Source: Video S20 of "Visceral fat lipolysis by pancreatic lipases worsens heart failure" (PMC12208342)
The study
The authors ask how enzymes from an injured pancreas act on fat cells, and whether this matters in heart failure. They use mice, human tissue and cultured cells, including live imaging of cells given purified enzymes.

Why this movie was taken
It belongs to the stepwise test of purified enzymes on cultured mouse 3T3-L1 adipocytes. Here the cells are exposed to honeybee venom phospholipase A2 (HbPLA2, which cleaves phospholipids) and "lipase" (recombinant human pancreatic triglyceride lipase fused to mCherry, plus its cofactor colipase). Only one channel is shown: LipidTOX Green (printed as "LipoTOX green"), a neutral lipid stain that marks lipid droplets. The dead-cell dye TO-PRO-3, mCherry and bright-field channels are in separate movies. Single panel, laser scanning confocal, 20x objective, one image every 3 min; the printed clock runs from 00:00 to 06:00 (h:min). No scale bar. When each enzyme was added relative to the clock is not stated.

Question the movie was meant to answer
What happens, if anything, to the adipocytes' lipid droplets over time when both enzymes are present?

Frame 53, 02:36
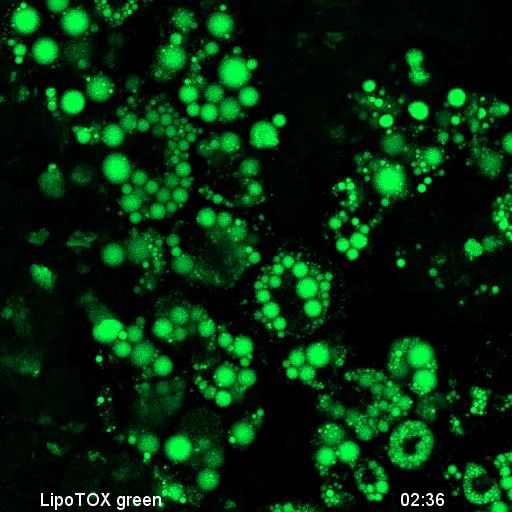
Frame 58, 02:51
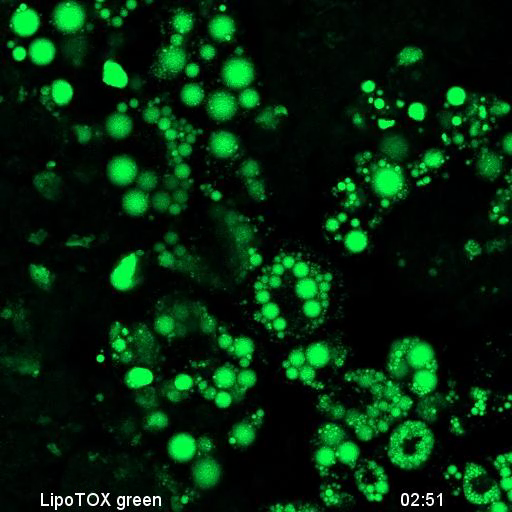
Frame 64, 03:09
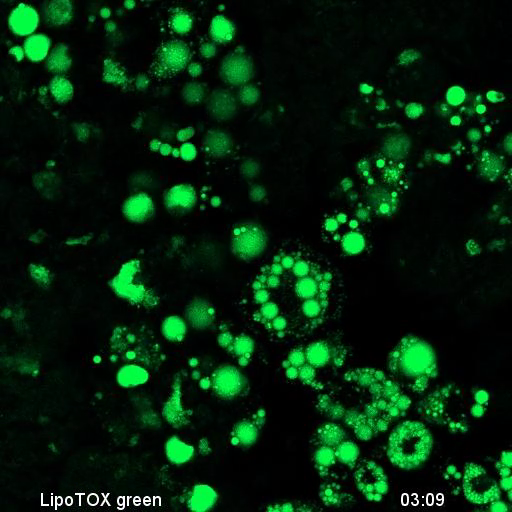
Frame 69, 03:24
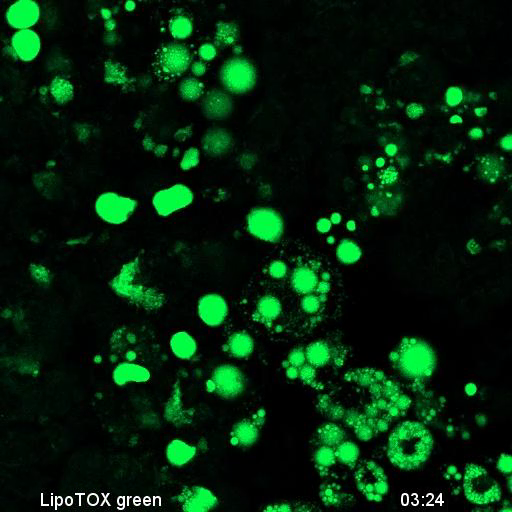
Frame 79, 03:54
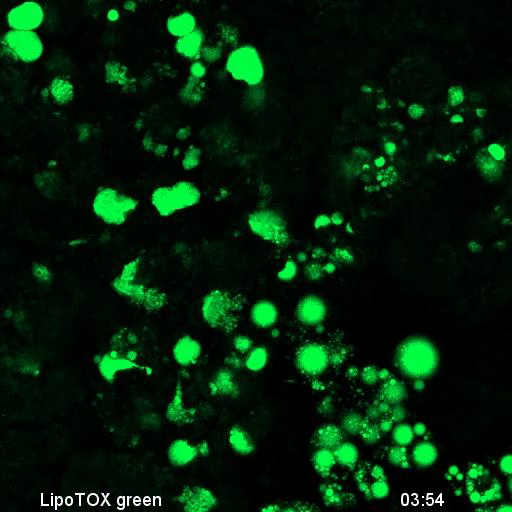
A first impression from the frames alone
Droplets fuse just ahead of the lipase edge, before bulk lipase enters the cell. Frames: the largest ring swaps small droplets for one big drop on one flank by 02:33 while the rest holds. The central ring merges into a few smooth drops between about 03:15 and 03:24. The small ring merges between about 03:30 and 03:45. My notes on the companion lipase channel say that these cells still excluded strong lipase signal, with the lipase-filled area at or near their border. Notes on a related movie, probably HbPLA2 before much lipase, say droplets stayed mostly separate for hours. Inference: fusion may need a diffusible signal from neighbours being digested, such as fatty acids, monoglycerides or lysophospholipids, acting on droplets already sensitised by HbPLA2. This would make necrosis propagate from cell to cell. Lipase below detection is the main alternative.

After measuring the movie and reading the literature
Fat droplets merge before visible lipase floods cells
In one dish of fat cells given a phospholipase plus pancreatic lipase, small fat droplets beside the dying zone merged into big ones before labelled lipase visibly filled the cell in 3 of 3 cells followed by eye, and droplet number fell before lipase covered a quarter of the cell in 8 of 11 measured cells; why is untested.

Adipocytes exposed to honeybee phospholipase A2 and pancreatic lipase do not simply lose their fat. As the dead zone approaches, small droplets first merge into large ones. Three rings were followed by eye and all three did this: the largest from 02:30, the central at 03:15-03:39, the small one at about 03:30-03:48. Bright-field images show half-merged shapes, so the fusion is real.

The deciding tests for the cause could not be run: albumin, added fatty acid, and unclipped lipase imaging are absent from these data. The orlistat movie went partly against a lipolysis signal: two cells beside lipase-filled ones merged droplets despite the inhibitor, one as dead-cell dye appeared.

Order was measured against the labelled-lipase movie of the same dish. In 3 of 3 rings fusion started about 30 minutes or more before visible invasion, with no red rise around new drops. Across 11 scorable cells, a quarter of the droplets were gone before lipase covered a quarter of the cell in 8, one of them by a single frame; in 3 lipase came first. Of 100 scorable droplets, 88 vanished before lipase reached that point, an inflated figure because oil excludes the label. Droplets nearer the edge went first in 5 of 9 testable cells, not significantly in 4. The dead-cell dye was too insensitive to show that membranes were intact, and in two cells it appeared at or before droplet loss.

Controls narrow the cause. Under HbPLA2, cells die over hours while droplets keep number and size. Figure S17 shows discrete droplets at 8 h with catalytically dead lipase. Active lipolysis therefore seems needed, though these controls are probably one dish and the figure has three time points.

The observation is confirmed in one dish. The diffusible signal is inference, at about two in five. A little active lipase below detection is almost as likely: the red display is clipped and rescaled, lipase lay between cells from 00:12, and the first drop in the largest ring touches the edge. A central-ring fusion site 65-75 px away favours something smaller.

The paper attributes necrosis to lipase entry, shows 0, 1 and 6 h, and no passage read describes merging. Drug-induced fusion in 3T3-L1 cells is known; left as new is fusion ahead of visible lipase, not found in the searches made.

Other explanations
1. Active lipase below detection enters first. For: clipped, rescaled display; lipase lay between cells from f5 and then faded, so cells were pre-exposed; first drop in the largest ring touches the edge; 3 of 11 cells had visible lipase first. Against: no red rise around fused drops; a central-ring fusion site was 65-75 px from the edge. About 38%.
2. Early membrane failure (ions, swelling). For: orlistat cell fuses as TO-PRO-3 appears, f74-76; cells D and O had TO-PRO-3 signal at or before droplet loss; the dye was too insensitive here to exclude it. Against: HbPLA2-killed cells keep separate droplets. About 15%.
3. Focus, pushing or misregistration. Against: bright-field intermediates, stationary neighbours, matched clocks. About 3%.
4. Time under HbPLA2 alone. Against: S16 and Figure S17. Under 2%.

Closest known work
Nearest opened: PMC3009727. Droplet fusion is rare in untreated cells but is triggered by high-dose H-89, ML-7, propranolol and SR 59230A, also in 3T3-L1 adipocytes, probably by a biophysical effect. Same: adjacent droplets merge rapidly in this cell line. Differs: drugs added uniformly, no enzymes, no moving edge. What is left as new: merging just ahead of a visible lipase zone, in one dish.
PMC12208342 (opened; source): same experiment; reports lipase entry and droplet loss, not merging before it.
PMC12692553 (search abstract only): lipid composition sets the barrier to monolayer fusion.
PMC10866454 (search abstract only): phosphatidylcholine synthesis prevents droplet coalescence.

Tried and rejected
Automatic fusion-event detector: 80 events forwards, 71 in the time-reversed movie, volume not conserved (ratio 0.62); it cannot tell fusion from focus change and is not used. Fixed-position droplet retention: HbPLA2 51-69%, treated 9% by f80; in orlistat 0 of 13 droplets now inside the red zone were retained, against 64-72% outside, but red masking affects the green-minus-red image, so supporting only. Orlistat droplet counts rise with display brightness (147 to 299), not used. TO-PRO-3 in S19 lies mainly on collapsed lipid drops and is near zero in nuclear holes even after lipase entry, so it is a poor death clock. Volume conservation across single fusions was not established.

